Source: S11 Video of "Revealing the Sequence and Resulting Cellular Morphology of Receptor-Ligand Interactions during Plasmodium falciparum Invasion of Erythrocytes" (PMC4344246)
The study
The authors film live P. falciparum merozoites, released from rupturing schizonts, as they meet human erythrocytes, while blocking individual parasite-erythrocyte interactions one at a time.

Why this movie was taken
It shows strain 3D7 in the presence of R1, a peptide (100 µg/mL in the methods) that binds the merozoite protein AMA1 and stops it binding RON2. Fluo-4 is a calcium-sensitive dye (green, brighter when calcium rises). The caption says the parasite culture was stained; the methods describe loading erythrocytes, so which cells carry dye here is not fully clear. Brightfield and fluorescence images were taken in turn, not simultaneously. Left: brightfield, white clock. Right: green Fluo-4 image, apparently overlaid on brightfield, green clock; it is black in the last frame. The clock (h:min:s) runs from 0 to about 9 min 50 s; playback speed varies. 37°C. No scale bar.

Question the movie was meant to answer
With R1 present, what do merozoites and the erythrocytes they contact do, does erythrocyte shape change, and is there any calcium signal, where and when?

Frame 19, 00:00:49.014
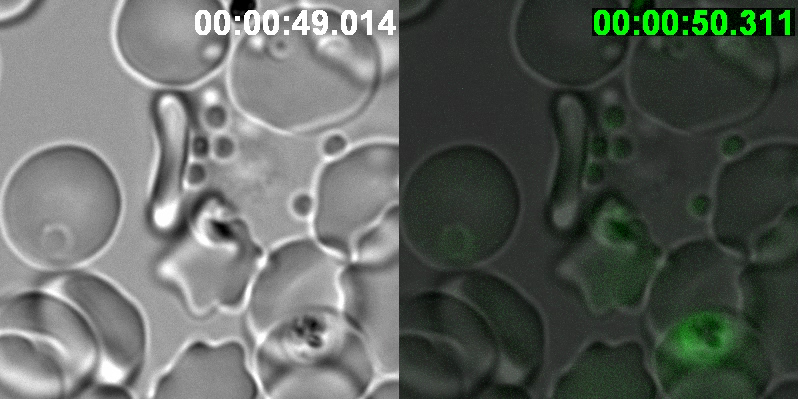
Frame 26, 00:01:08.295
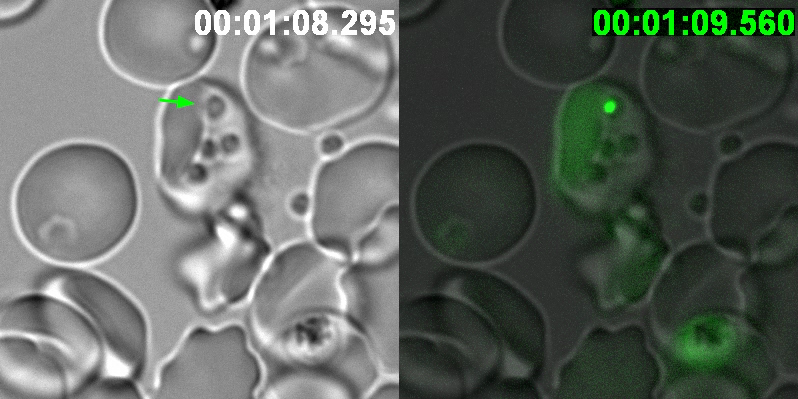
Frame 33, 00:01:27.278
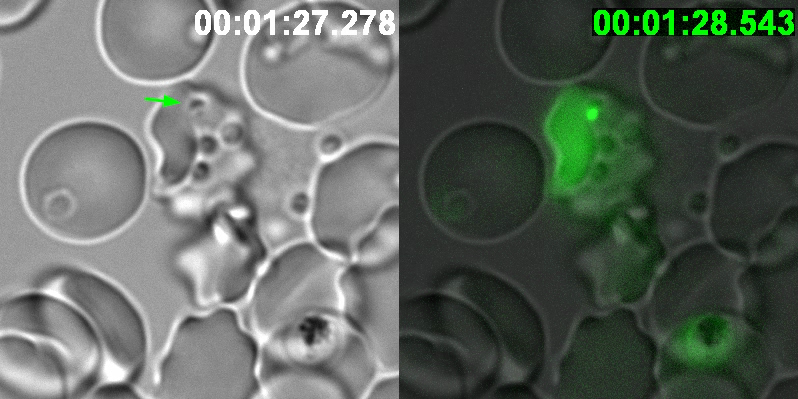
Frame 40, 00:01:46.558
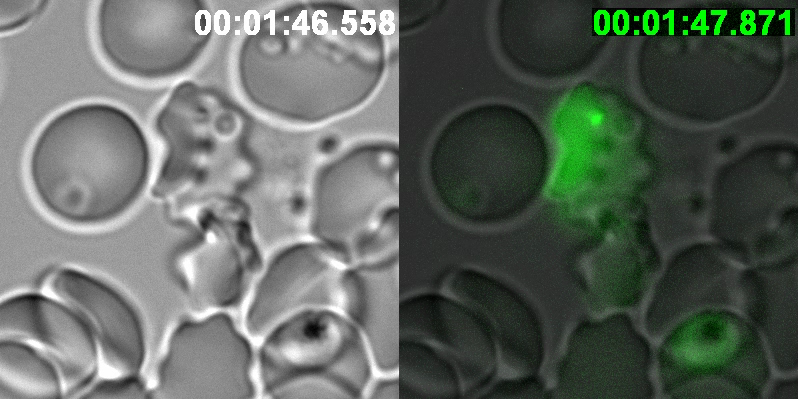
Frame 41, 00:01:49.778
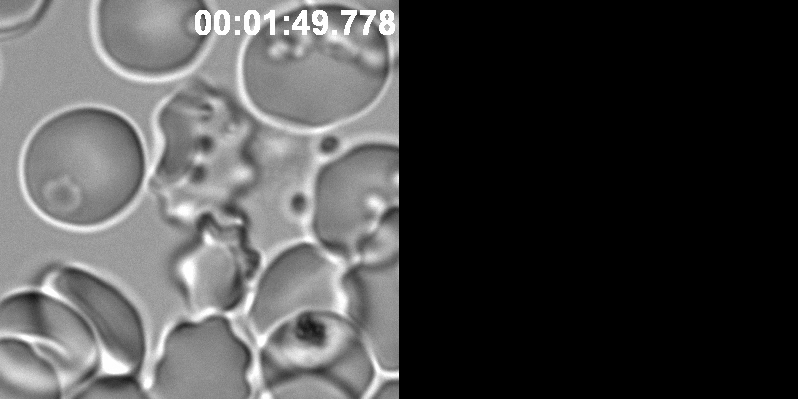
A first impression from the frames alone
The Fluo-4 spot does not drain after the host cytosol fills, and lasts at least 40 s. Seen: the spot appears before the cytosolic rise and is still distinct at 1:48, without clear decay once the host has reached its plateau. Its brief blur coincides with a focus shift. Established: normally AMA1-RON2 junction formation and entry follow the flux. Inference: without the junction, an apical opening or rhoptry compartment joined to the host may stay open, or dye and calcium may be trapped in a closed compartment. A sealed pocket and an open pore predict different exchange with the cytosol.

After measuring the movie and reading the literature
Calcium-dye spot outlasts red cell filling
In one filmed contact where a peptide kept a malaria parasite from entering a red cell, a bright calcium-dye spot at the contact lasted at least 41 seconds, but its steady brightness is partly a display limit and one untreated invading parasite also kept such a spot for at least 22 seconds.

The decisive tests are missing. No photobleaching, calcium-insensitive dye, unsaturated recording or second R1 fluorescence movie exists here, so neither the effect of R1 nor an open against a sealed compartment can be judged. What follows concerns one contact.

A merozoite that commits to a red cell shows a bright calcium-dye spot at its tip, thought to mark rhoptry discharge, and then enters. R1 blocks the AMA1-RON2 junction, so entry fails. Here the spot is absent in frame 24 and bright in frame 25 while the host is still dark; the host then fills to a plateau by about frame 30. The spot remains in 16 of 16 frames, at least 41 seconds, until fluorescence recording ends. The blur at frame 39 comes with lost brightfield sharpness. That part of the observation stands.

'Without clear decay' does not follow, because the centre is clipped in 15 of 16 frames. The unclipped evidence is mixed. Contrast between the rim and its surroundings falls under all six definitions, by 16-26% even on the host plateau, and the saturated area shrinks after frame 29. But the absolute rim brightness is flat (+1%), and some fits rise again in late, poorly focused frames. A slow loss is likely if host glow adds to the spot, but that is inference.

Does R1 lengthen the spot? The paper's untreated mean is 11.3 seconds, SD 10, in another strain, so 41 seconds is long. Against this, one untreated invading merozoite in S13 keeps its spot at least 22 seconds, possibly over 40; the other S13 spot lasts about 12, the S14 spot about 5-8. The second contact in this same R1 movie was strong for two frames only. So one of two R1 contacts is long, and one of three untreated spots exceeds 20 seconds.

The paper reports puncta with R1 in 11 of 28 echinocytosis events and proposes an opening between rhoptry and host. Fig 3 and S2 Table show the R1 condition, with loaded erythrocytes and no invasion in 12 ruptures, but no spot durations. PMC8206130 repeats the R1 flux without a lifetime in the passages I read. In Toxoplasma a RON2-independent pore closes in under a second, so a lasting spot need not mean an open pore.

My reading: a long, bright example of the known apical spot, in a small compartment distinct from the flooded host. The stained merozoite's own calcium remains a serious rival. What is left as new is one lifetime, in one R1 contact.

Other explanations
1. Merozoite's own dye reporting sustained parasite calcium: about 20%. FOR: free merozoites are green before contact. AGAINST: S2 Table names loaded erythrocytes; puncta occur with unstained parasites; host rise within about 3 s.
2. R1 itself prolongs an open or trapped compartment (the reader's version; overlaps with the best explanation): about 15%. FOR: at least 41 s against untreated mean 11.3, SD 10 s. AGAINST: different strain (W2mef) and a selected bright event; a bright spot stays above threshold longer; untreated S13 spot at least 22 s; the other R1 contact bright for 2 frames.
3. Spot truly constant, contrast lost only because surrounding host glow rises or focus drifts: about 30%, on the separate question of decline. FOR: flat absolute rim. AGAINST: shrinking saturated area after frame 29 despite rising background; stable brightfield sharpness to frame 38.
4. Saturation or brightfield bleed-through with no real spot: under 3%. Unclipped rim stands well above surroundings; red and blue only 24-48.

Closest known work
Nearest: PMC4344246 (source, opened). Same: apical punctum with R1, rhoptry-opening model, untreated lifetime. Left as new: one R1 lifetime (at least 41 s) and its persistence above a flooded host.
PMC8206130 (opened). Same: R1 (n=22), Fluo-4-loaded erythrocytes, apical flux and echinocytosis without entry. Differs: no flux lifetime with R1 in the passages read; its figures were not viewable.
PMC12549902 (Toxoplasma, opened): RON2-depleted parasites still make a transient conductance pore; duration 322 against 374 ms (no difference found), peak state longer, 73 against 118 ms. Differs: another parasite, milliseconds, depletion. It warns against equating a lasting spot with an open pore.
PMC9712106 and PMC10794152 (opened): flux at the contact, upstream blocks; no R1 lifetime in the passages read.
Searches 19, 20, 22-24, 31, 32, 36 gave no closer title.

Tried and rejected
- Peak brightness: clipped, unusable for decay.
- My first version said the spot fades by 40-50%. Narrowed: the absolute rim is flat, only contrast falls, and masked fits rise in frames 36 and 38-40.
- S13 lifetime against the next-best maximum in the same cell: ratio 1.5-3.4 from 17.7 to 39.7 s, then 1.13 with a jump in position, later 1.2-2.1 to about 64 s and beyond; so only about 22 s is counted as certain.
- Second S11 contact: DoG 74 and 52 in frames 7-8, 55 again in frame 14, free merozoites 8-20; later flickers are confused by movement and refraction.
- S15 viewed only as a sheet. First script failed on an import.

